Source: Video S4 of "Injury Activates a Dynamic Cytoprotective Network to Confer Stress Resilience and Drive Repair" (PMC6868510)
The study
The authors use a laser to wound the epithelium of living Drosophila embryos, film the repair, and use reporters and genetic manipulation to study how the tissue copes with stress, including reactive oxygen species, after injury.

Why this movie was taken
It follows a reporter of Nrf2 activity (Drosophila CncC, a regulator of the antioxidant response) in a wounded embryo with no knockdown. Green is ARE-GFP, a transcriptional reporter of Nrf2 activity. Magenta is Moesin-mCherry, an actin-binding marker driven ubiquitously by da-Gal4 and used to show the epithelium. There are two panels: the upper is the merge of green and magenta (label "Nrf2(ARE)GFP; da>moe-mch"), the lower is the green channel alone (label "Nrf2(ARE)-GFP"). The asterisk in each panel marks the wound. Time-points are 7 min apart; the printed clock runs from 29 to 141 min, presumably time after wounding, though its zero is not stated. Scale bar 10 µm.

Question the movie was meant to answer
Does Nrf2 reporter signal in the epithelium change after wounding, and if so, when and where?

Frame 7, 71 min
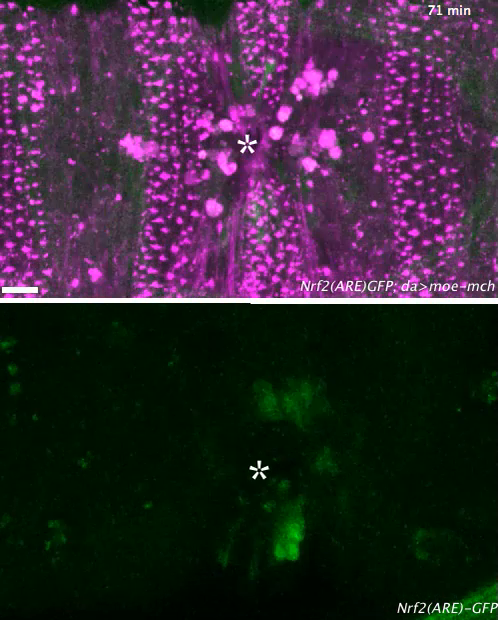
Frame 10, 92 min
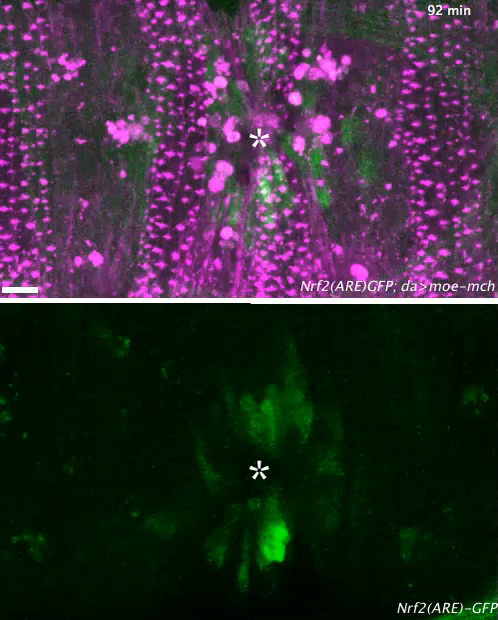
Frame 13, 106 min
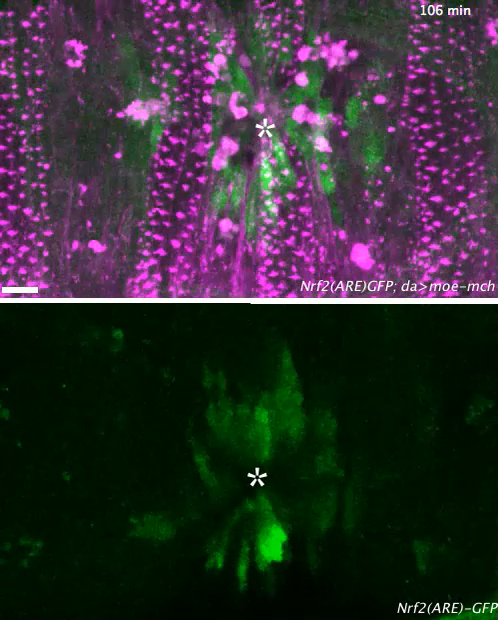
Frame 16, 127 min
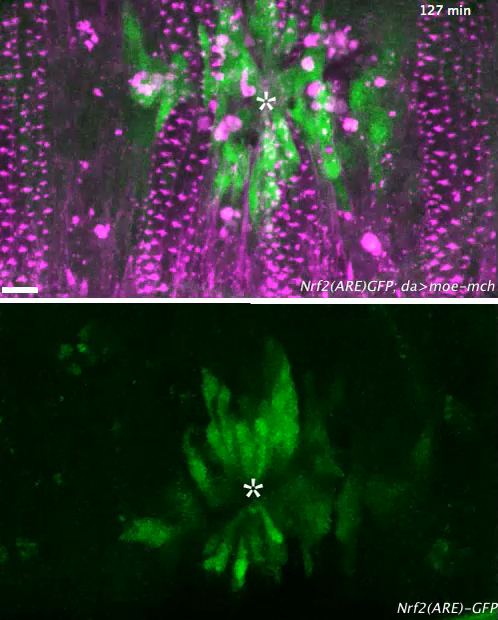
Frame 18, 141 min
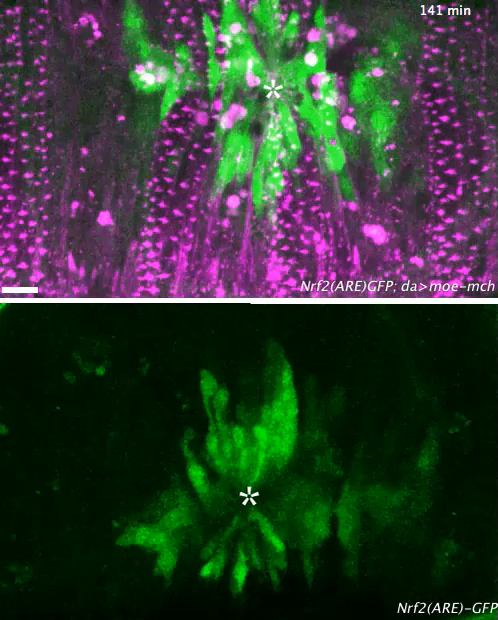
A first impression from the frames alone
The antioxidant response skips a neighbouring denticle belt and reappears beyond it. From about 106 min, and clearly at 127-141 min, many cells of the neighbouring denticle belt stay dark for ARE-GFP. Cells along that belt's far margin, farther from the seam, become strongly positive. The response therefore does not simply fall with distance, as one diffusing oxidant signal in a uniform tissue would predict. Inference: epidermal cell fate (denticle-forming or smooth), a different Keap1-CncC threshold, or a second local source such as the Moesin-rich cluster may decide who responds. Denticle cells are not wholly incompetent, because some in the wounded belt are positive.

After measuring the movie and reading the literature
Wound stress response can skip a denticle belt
In one wounded fly embryo, an antioxidant reporter lights up near the wound and again beyond a band of denticle-bearing cells that stays mostly dark, and a different stress reporter shows the same gap at two bands in a second embryo.

The cause proposed by the first reader, cell fate or a Keap1-CncC threshold, could not be tested: no compartment marker, oxidant sensor, optical sections or second ARE-GFP embryo is available. What follows concerns the pattern, in one ARE-GFP embryo and one belt.

When the ventral skin of a fly embryo is wounded, cells around the hole switch on protective genes, described in the paper as a wave spreading out. The first reader saw a neighbouring denticle belt stay dark while cells beyond it lit up.

The pixels support this for part of that belt. At 141 min, on the upper rows, green is 215 on the seam side, 54 in the belt and 160 at the far margin; the belt is no brighter than before the far margin rose. The far margin exceeds the belt in 0 of 45 rows at 92 and 106 min and in 45 of 45 over the last three frames. Belt puncta are sharp, so it is in focus. Against a clean skip, green crosses part of the belt near the seam level, lower rows show no reappearance, and away from the Moesin-rich cluster the rise begins at 113-120 min. The green-only panel could not be aligned with the merge and was not used.

A JNK reporter in another embryo shows the pattern more strongly, at 2 of 2 flanking belts: 246, 14, 203 on one side and 248, 7, 221 on the other's upper rows at 110 min. Figure S4J looks similar by eye; Figure 6C appears to be the same embryo as the movie. GstD1 does not clearly repeat it: 14-33% of rows, and denticle cells in line with the wound respond strongly. Figure S4F-G looks nearly continuous.

I favour positional differences in responsiveness or timing, at about even odds. A local hemocyte source remains possible for the patch beside the cluster here, though JNK bands are long and two-sided and the paper reports JNK and GstD1 activation without immune cells. Since JNK activity comes about 30 minutes earlier with similar gaps, a shared earlier cause is simpler than an Nrf2-specific threshold; this is inference. A rule that denticle cells do not respond is wrong.

The images in the paper show the gap, but the passages I read neither mention nor plot it. The nearest opened idea elsewhere is segmentally undulating EGFR survival signalling in the same tissue, without wounds (PMC6231689). My search covered openly licensed titles and abstracts only. Several embryos segmented by row, with engrailed labelled, would settle it.

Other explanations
1. Local source at the Moesin-rich (probably hemocyte) cluster: about 20% for this ARE-GFP patch. For: the patch starts near the cluster (118 at 106 min at y95-115, part of it the cluster itself) and lower rows away from it do not light up. Against: JNK bands are long, bilateral and not centred on clusters; the paper reports a similar GstD1 and JNK pattern in srp mutants, and Figure S4H shows striped GstD1 there, but without denticle labels. Untested for ARE-GFP.
2. Reporter effect (promoter strength, GFP maturation or GFP per area in denticle cells): about 12%. For: only fluorescent reporters were imaged. Against: two reporters show gaps, and other denticle cells do light up.
3. Mosaic cell-to-cell variability: about 10%. For: ARE and GstD1 patterns are patchy, and one embryo cannot exclude chance. Against: JNK gaps follow the belts on both sides.
4. Optical or projection artefact (fold, contact-zone mask, focus, colour mixing): about 8%. For: the belt lies inside a darker contact zone, and a dark fold exists on the right. Against: the background difference is about 10-15 levels versus about 100 for the signal; belt puncta are sharp.
Upstream calcium-wave heterogeneity is a possible mechanism within the best explanation: Figure 6A' at 5 s shows dark vertical lines, unmeasured and UAS-driven.

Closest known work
Nearest opened: PMC6868510 (source). Same data; reports outward waves and hemocyte-independent GstD1/JNK reporters. What is left as new is only the description that a denticle belt can be skipped and its recurrence with a JNK reporter.
PMC6231689 (opened passages): EGFR/dpERK undulates along each segment, peaking near segment boundaries, with position-dependent apoptosis. Same: segmental position sets a survival outcome in this tissue. Differs: no wound, no Nrf2 or JNK reporter.
PMC3629559 (opened passages): wound calcium wave spreading by gap junctions and driving DUOX/H2O2. Same: upstream signal, same tissue. Differs: no segmental gaps in the passages read.
Seen as search openings only, not opened: PMC4220000 (Dpp/Schnurri restrains JNK-induced apoptosis); PMC8214761 (Nrf2/Gadd45 in one renal cell subtype).

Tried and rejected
Lower green-only panel as linear readout: rejected, could not be aligned with the merge (best r 0.66).
Simple vertical flip of that panel: rejected, flipud no better than other orientations.
Focus loss in the belt: rejected, puncta dense and sharp.
'The whole belt is skipped': rejected, bridged at y55-85; lower rows show no reappearance.
'From 106 min': softened to 113-120 min on cluster-free rows.
'Denticle cells cannot respond': rejected.
GstD1 as a clean replicate: rejected, 14-33% of rows.
Figure 6C as an independent replicate: rejected, it appears to be the Video S7 embryo.
The 1.5x ratio alone as evidence: rejected, it passes 44-66% of pre-response JNK rows at near-zero values.

